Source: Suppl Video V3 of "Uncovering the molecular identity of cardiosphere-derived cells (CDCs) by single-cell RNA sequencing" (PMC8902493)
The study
The authors compare CDCs, cells grown from human heart biopsies, with cardiac fibroblasts (CFs) and other heart cell types, and test in culture what extracellular vesicles (EVs) released by CDCs or CFs from infants and adults do to other cells.

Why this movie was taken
By file order it is one of six movies (V1–6) of the endothelial scratch assay. Primary human endothelial cells were treated with mitomycin C to prevent proliferation, a scratch was made in the cell layer, and the gap was filmed for 48 h. Across the set, cells were in supplemented growth medium (positive control), serum-free medium (negative control), or serum-free medium with infant or adult CDC- or CF-EVs. Which condition this file shows is not stated. Single panel, greyscale transmitted-light-type image, no fluorescent marker mentioned. The printed clock runs from day 0, 0:00 to day 2, 0:00; a scale bar is printed at lower left but is not clearly legible.

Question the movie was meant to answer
How do the endothelial cells on either side of the scratch behave over two days, and does the cell-free area change?

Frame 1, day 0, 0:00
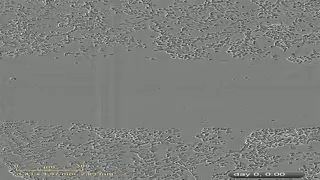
Primary human endothelial cells line blood vessels as a single sheet, held together by VE-cadherin junctions and anchored to matrix through integrins. In other endothelial cultures, a scratch removes neighbours from one side of the edge cells. These cells then lose contact restraint, extend Rac- and actin-driven lamellipodia and crawl into the space, pulling followers along; VEGF, FGF and serum factors strengthen that drive and keep the cells alive. Because mitomycin C crosslinks DNA and blocks division here, closure should depend on migration and spreading, set against any retraction, detachment or death. The assay asks whether the medium or the added EVs sustain that movement, but this file's condition is not stated.

At time zero the wound is freshly open. Two banks of cells, seen by refraction at their edges, face each other across a nearly bare strip holding only a few isolated bodies, probably stranded cells or fragments left by the scratch. The banks are not fully confluent: cells form dense patches and looser strands around bare pockets, some opening onto the wound, so edge cells already have free space beside and behind them as well as ahead. No directed advance can be judged yet; this is the baseline.

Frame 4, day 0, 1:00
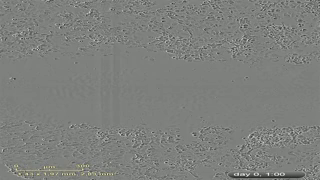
The wound has barely begun to close after one hour. The edge cells hold almost the same lines, with at most a slight outward shift along the dense patch on the lower bank, and the few bodies stranded in the gap stay where they were. Edge cells elsewhere may need time to repair damage and polarise, but a slow start is not the rule: scratched pulmonary artery endothelium closes fastest within the first five hours (PMC8064576). This pause may therefore already reflect modest drive, though one hour is too short to say.

The clearer change lies within the banks. About a third of the sharp refractile bodies are lost from view, and faint texture now extends into several pockets that looked bare. The cells are probably flattening and respreading after the scratch and medium change, lowering their profile and covering free space around them. A focus or compression change could also soften contrast, and some pockets may have held thin cells all along. There is no widespread retraction of the edges.

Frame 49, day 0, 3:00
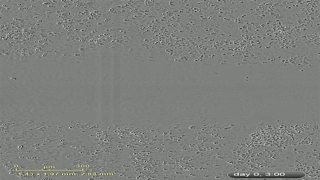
The endothelial cells are flattest around 2:00, then begin to stand up again, while the wound narrows only slightly. Sharp refractile bodies reach their lowest number at 2:00 and start to reappear by 3:00, mostly as separate rounded profiles. In the dense patch on the lower bank, packed, joined outlines at 1:00 give way to distinct bodies by 3:00, although the patch holds about as many of them, so its cells are changing profile more than leaving. The upper bank shows no clear loss of clustering. Faint texture and scattered cells border or occupy several former pockets, supporting the earlier idea that free space behind the front competes with the wound for spreading cells. Rac-driven spreading followed by renewed cortical tension would produce this order.

The compact bodies could be the thick nuclear regions of flattened cells whose thin margins are hard to see, or cells partly rounding under stress; this view cannot separate the two. A few cells sit just ahead of the former upper edge, and the lower patch bulges slightly forward, but most of the gap stays bare. Edge cells have probably begun protruding, without yet sustaining a collective advance.

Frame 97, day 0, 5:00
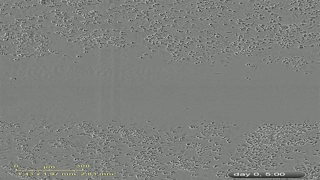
The endothelial cells are becoming individually thicker again, rather than gathering into groups or pushing far into the wound. Over these two hours the number of sharp bodies rises by about a third, most clearly in the lower bank, yet the bodies lie no more clumped than at 3:00; in the upper bank they become slightly more evenly spaced. The early flattening was therefore temporary. The cells are probably pulling in their margins as RhoA-driven actomyosin tension outweighs Rac-driven spreading, which exposes some gaps between them, including the one beside the dense lower patch. A focus shift could also sharpen the outlines, and weak growth-factor support would favour such recompaction.

Both fronts gain at most about one cell-body spacing. A few cells sit slightly ahead of the upper edge, but no continuous sheet follows, and the stranded bodies have not moved appreciably. The cells are regaining height before they have made any directed closure.

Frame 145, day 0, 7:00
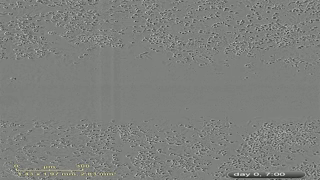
The endothelial cells shuffle locally within compact banks, with no net change in either the banks or the wound. The number of sharp bodies stays near its 5:00 level. Some lower-bank cells near the front form short chains and small pockets open behind them, but the upper bank remains evenly spaced, so a general gathering by cohesion is not yet evident. Near the upper front, a loose cluster thins into a narrow strand running along the wound, and a short chain now reaches from the bank toward cells that had sat ahead of it.

Such chains probably form when cells elongate, keep VE-cadherin contacts and pull on one another through actomyosin. Endothelial cells also make cord-like patterns in other sparse cultures, but these strands are not evidence of vessel formation.

Both fronts remain almost stationary and the stranded bodies stay put. Faint texture just ahead of the lower edge could be thin lamellipodia, but is too weak to count as advance. Scratched pulmonary artery endothelium makes its fastest advance within five hours (PMC8064576), so by seven hours a simple start-up delay explains the lack of closure less comfortably; poor edge continuity or weak growth-factor drive could both contribute.

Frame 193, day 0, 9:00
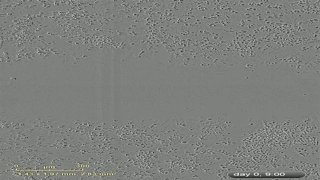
The endothelial cells at the wound margin are beginning to pull forward in places, but without a coherent sheet behind them. At one end of the upper bank, the front row gathers into a band along the wound and edges slightly outward, while a bare pocket opens between it and the dense patch behind. Traction from the front cells probably exceeds the strength of their VE-cadherin links to followers, although followers contracting backward would open the same pocket.

The short chain seen at 7:00 does not last: its links thin out over both hours, leaving a few separate cells. Fine streaks beside these cells, and along parts of the lower front, sharpen by 9:00. They are probably thin protrusions or the margins of flattened cells, which makes the lamellipodia I suspected at 7:00 more plausible.

Closure is slow but real: since the start the strip between the banks' cell bodies has narrowed by roughly a tenth, with the lower front one to two cell-body spacings ahead of its original line. The stranded body stays put.

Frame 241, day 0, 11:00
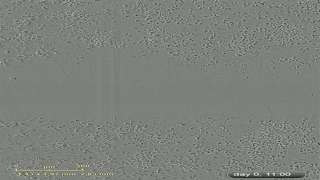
The endothelial cells at the margin are probing the wound with thin protrusions while their bodies follow only slowly. The strip between the banks' cell bodies is now about a seventh narrower than at the start, a creeping gain rather than a sheet advance. Ahead of the dense lower patch, fine streaks become clear by 11:00 while the packed cells behind move little over these two hours. This strengthens the case for thin protrusions. Rac- and Cdc42-driven actin assembly probably extends them, but without firm adhesions and rear release they need not move the cell body far.

Beside that patch, a loose front cluster thins into a short slanting strand, its outermost cells only slightly farther into the gap. On the upper bank, the band that edged forward by 9:00 loosens rather than continuing outward. An elongated cell near the upper front loses its sharp outline, probably by flattening, though detachment or a contrast change is possible.

One small body shifts within the gap during the first hour, then stops. With no visible cell sheet reaching it, it is probably a loosely attached cell or fragment, not evidence of closure.

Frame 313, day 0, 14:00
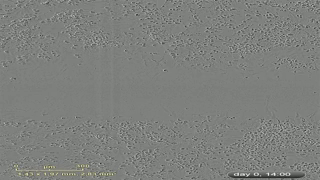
The endothelial cells still reach into the wound far more than they move into it. Ahead of the dense lower patch, one thin process fades at 12:00, then reappears longer and reaches well beyond the packed cells by 14:00, with shorter ones beside it. Returning at nearly the same place over hours, it is probably an adhering protrusion or the margin of a very flat cell, supporting the earlier reading. The bodies behind it hardly advance, so traction at the tip probably cannot overcome rear adhesion and links to neighbours. Instead, that patch becomes more even as cells fill the notch behind its front.

Beside it, the slanting strand breaks into a few separate cells, another short-lived connection. At the upper margin, branched thin processes and a compact refractile body appear between 13:00 and 14:00, probably flat cells contracting or one rounding under stress; a drifting cell is also possible. The wound remains largely bare, and protrusion alone is not closing it.

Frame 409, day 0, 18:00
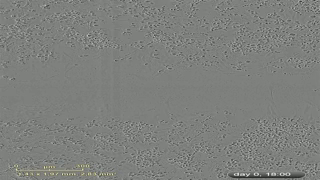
The endothelial cells at the upper margin are becoming more motile and are moving out individually, not as a sheet. The compact body seen there at 14:00 lengthens into a slanting spindle by 16:00, puts out thin processes toward the wound by 17:00, then separates into distinct bodies by 18:00. This weakens my suggestion of stress rounding and points to live cells respreading; two adjoining cells parting is likelier than a division, given mitomycin. Nearby, the branched processes give way to distinct cells, and other bodies align into a short strand reaching outward from the bank.

Ahead of the dense lower patch, the long process resolves from 15:00 into two pieces, a spindle well out in the gap and a shorter one nearer the patch. It is probably not one protrusion but at least two thin, polarised cells in file, so some cells have left the patch although the patch itself stays almost in line. Thin arcs and streaks also appear ahead of both fronts, probably margins of very flat cells held by new integrin adhesions, so the true front may lie beyond the visible bodies and I may have underestimated spreading. The centre still looks largely bare, so closure remains partial and uneven.

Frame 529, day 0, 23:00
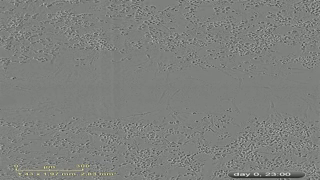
The endothelial cells are now putting thin, elongated shapes deep into the wound from both banks, while the compact bodies behind hold nearly the same lines. By 22:00-23:00, slanting streaks lie near the middle of the gap, and a long one runs almost parallel to the lower front. They are probably margins of very flat, polarised cells, which would support my suspicion at 18:00 that the true front is ahead of the visible bodies, though whole cells cannot be outlined here.

These extensions are not all stable. Ahead of the dense lower patch, the outer spindle becomes a small triangular body by 19:00, joined to the inner one by a thin thread, and the file reaches more than halfway across the wound. By 22:00 the thread and outer body have faded, leaving only the inner piece. Two or more cells probably lost contact as one flattened or moved on; one process this long retracting is less likely. The patch itself barely advances.

At one end of the upper bank, a clump spreads into a row along the margin, and on the lower bank a short strand angles slightly outward. The spindle's neighbourhood at the upper front disperses without a lasting advance. No sheet crosses the gap; about a day in, the area free of cell bodies is down by only about a sixth.

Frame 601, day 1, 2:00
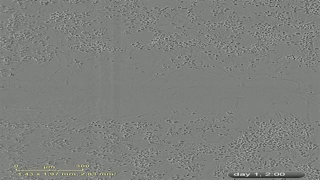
The endothelial cells at the upper margin are now moving bodies as well as processes into the wound, still in small groups. At one end of that bank, a few cells leave the margin and by 1:00 on day 1 lie beside the body stranded in the gap since the start, which has hardly moved. This is modest but real local advance. Farther along, loosely scattered cells ahead of the bank draw into a tight cluster, while a slanting process nearby sharpens, thickens, then bends by 2:00. Such hourly remodelling suggests live, polarised cells repeatedly making and releasing integrin adhesions, with contacts and actomyosin tension gathering neighbours.

Behind the front, one marginal pocket rimmed by cells at 0:00 fills in, while rounder bare pockets open within the dense upper patch, so cells are still being redistributed rather than supplied as a sheet. Near the dense lower patch, thin processes from both banks come close, perhaps bridging, but the lower bodies barely advance and most of the gap stays open.

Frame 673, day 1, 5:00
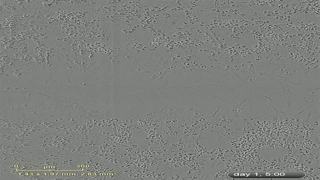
The endothelial cells are now organising the banks into a mesh of dense cords around bare pockets, while only single cells explore the wound. In the lower bank, front-row cells link into a more continuous band by 3:00, and the space behind them clears and rounds through 5:00. The pocket inside the dense lower patch and one in the upper bank also become wider and better rimmed. Cell-cell adhesion and actomyosin tension probably pull cells into these cords, though very flat cells could still cover some pockets.

Ahead of the dense lower patch, thin streaks give way to sharper spindles and bent processes, clearest at 4:00-5:00, so these are probably polarised cells migrating individually. The patch itself stays in line. Farther along the lower front, the long process running beside it shortens to compact bodies by 4:00, fitting release and contraction. A refractile body appears mid-gap only at 5:00; a flat cell rounding up or a drifting cell could explain it. Both main fronts hold, so closure remains small.

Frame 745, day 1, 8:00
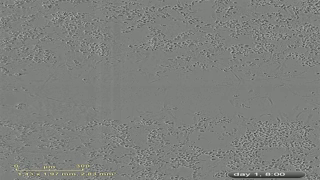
The endothelial cells that have reached the wound are now associating with each other there, while the sheet behind them still does not follow. Near one end of the gap, a few scattered bodies off the lower front line up by 7:00 and draw into a tight cluster by 8:00. This is gathering without division, given mitomycin, probably as flat cells thicken, make contacts and pull together by actomyosin tension. Ahead of the dense lower patch, several spindles seen at 5:00 give way to a bent process and a loose group of compact bodies, fitting rear retraction or rounding.

Protrusion still turns over: beside the upper front one wavy process fades as a slanting streak sharpens. The refractile body that appeared mid-gap at 5:00 stays round and shifts by one to two of its own lengths toward the upper bank, perhaps tugged by an unseen flat cell, or simply drifting. The body stranded since the start lies elsewhere and settles after a short move along the wound.

The banks keep condensing. An upper lobe compacts from an irregular column to a rounded patch, and a lower clump becomes a more isolated island. The main fronts hold, so closure stays small.

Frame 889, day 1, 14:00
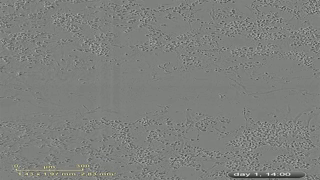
The endothelial cells in the wound keep changing partners and shape, but the sheet still does not follow. The tight cluster that formed off the lower front at 8:00 loosens by 10:00, yet two or three bodies, probably from it, stay together and travel farther from the lower bank through 14:00, so part of that association lasts. A neighbouring cell trails a long slanting process by 9:00-12:00, fitting polarised crawling with slow rear release.

The round body that appeared mid-gap at 5:00 is joined by a second by 10:00-11:00. The two separate by 12:00 and look fainter by 14:00, probably by flattening. Live cells are now likelier than debris; because the second body first shows a short distance away, an arriving neighbour fits better than division, as mitomycin would predict. The body stranded since the start is still sharp and in place.

Ahead of the dense lower patch, the bent process goes and the loose group tightens into a compact row by 13:00. It is gone by 14:00, when a compact body sits farther along the gap, possibly the same cells. By then a very long thin process lies nearer the upper front, probably a stretched cell or several end to end. At that front, scattered marginal cells gather into a compact clump. Both fronts nearly hold and the gap stays mostly open.

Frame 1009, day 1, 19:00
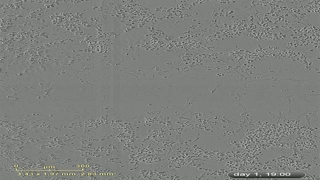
The endothelial cells in the wound are now polarising and making longer contacts with one another, but still without a sheet behind them. Near one end of the gap, a few loose bodies draw together from about 16:00, and by 19:00 form a star-shaped group with thin processes radiating outward. Closer to the upper front, the faint pair left from the 5:00 body gives way to a spindle stretched at both ends. The compact refractile body first seen in mid-gap at 14:00, a different one, moves one or two body lengths toward the upper bank by 16:00, then elongates and puts out a process in that direction by 18:00-19:00. This makes a live, attached cell, or a tight pair, likelier than debris. Microtubule-stabilised tails and integrin adhesions probably hold these long shapes.

The upper marginal clump seen at 14:00 disperses, passing through a long slanting strand at 17:00, so that gathering was again brief. Nearby, the front row breaks up while the band behind compacts into a smooth arch, and a pocket widens within the dense lower patch, fitting tension-driven cord formation. Migration is active, yet both main fronts hold and most of the gap stays open.

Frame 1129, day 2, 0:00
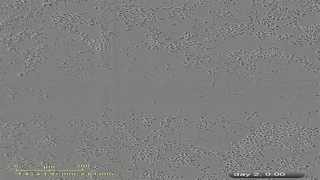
The endothelial cells finish two days alive and motile, but closure has stalled: the area free of cell bodies does not fall over these last five hours. The star-shaped group in the gap opens into a loose ring by 20:00, draws into a slanting row by 22:00, then shortens into a compact row by 23:00, so its contacts persist while its shape turns over, probably through cycles of adhesion, release and actomyosin contraction. The compact mid-gap body that sent a process toward the upper bank at 19:00 follows it steadily by several body lengths, the clearest directed crawl in this interval. Ahead of the dense lower patch, cells joined by a long slanting process at 21:00 shorten into a small detached group by 22:00, fitting rear or tip release.

Cohesion keeps shaping the banks. Scattered cells at one end of the upper bank condense into a wedge tapering toward the wound, while the space around it clears.

Against the first frame, the strip between the banks' cell bodies is about a quarter narrower, a modest gain, although very flat margins may hide some coverage. Weak growth-factor drive could explain the stall. The patchy starting layer may add to it, but another culture of the same set began patchy and still filled its gap. The outcome alone cannot identify the treatment.

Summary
Endothelial cells close a scratch by releasing edge cells from contact restraint. In other endothelial cultures, Rac-driven protrusion, integrin traction and VE-cadherin links then carry a sheet forward, fastest within the first five hours in pulmonary artery endothelium (PMC8064576). Mitomycin C blocks division here, leaving migration and spreading to cover the gap. The layer began patchy. Over the first 2 h the cells flattened and lost much of their refractile outline, but from 3:00 to 5:00 they thickened again and stayed compact. Over the first 11-14 h cell bodies crept forward by two or three body spacings in places, narrowing the strip between the banks by about a seventh, then nearly stopped. Thin processes led from 9:00, and by 15:00-21:00 files of thin cells reached deep into the gap. During day 1, single cells and small groups entered the wound; some groups dissolved, others kept together while changing shape. Meanwhile the banks condensed into cords around widening pockets, clear by 5:00 on day 1 and at the end. Cohesion and actomyosin tension probably gathered cells sideways and backward more effectively than traction drew them forward. The cells remained motile, but no sheet crossed, and closure stalled over the last ten hours.

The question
The movie answers this partly. The endothelial cells on both sides stay active for two days, but they mostly rearrange within their banks and explore the wound singly or in small groups. The strip between the two fronts of cell bodies ends about a quarter narrower, so the cell-free area shrinks but does not close. If faint streaks are counted as cover, the loss may be nearer two-fifths, and very flat margins could hide more. Other movies of the set help. In the first (V1), cells flatten early, stay flat and fill a gap of similar width by about 24 h, from a layer that was also patchy; it is probably the growth-medium control. In the second (V2), cells recover compact outlines as here and the gap stays open. Patchiness alone is therefore unlikely to explain the failure here, and weak growth-factor drive is a better guess. Since no file's condition is stated, this does not reveal the treatment or any EV effect.

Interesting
First, the cells flatten for about two hours and then recompact, and the banks later become a mesh of cords around pockets, clearest from 5:00 on day 1. The culture that closed kept its cells flat, so sustained spreading may be what closure needs, and cell-cell tension may compete with it. I am fairly confident of the pattern, less of the cause; growth-factor addition at 5 h, and mild ROCK or myosin inhibition or VE-cadherin blocking, would test it.

Second, long thin shapes extend for hours while the dense lower patch behind holds its line, from 11:00 to about 21:00. They reach more than halfway across the gap and break into separate spindles from 15:00, so they are probably cells leaving in file, with followers not recruited. I am moderately confident; membrane and paxillin labels with traction force microscopy would show where each cell ends and grips.

Third, cells in the gap repeatedly gather and part, as in the cluster at 8:00 on day 1 and the star-shaped group at 19:00. They may be re-forming junctions away from the sheet. I am confident of the gathering, but the junctions are a guess; live VE-cadherin reporters with sparse nuclear tracking would test it and exclude division.

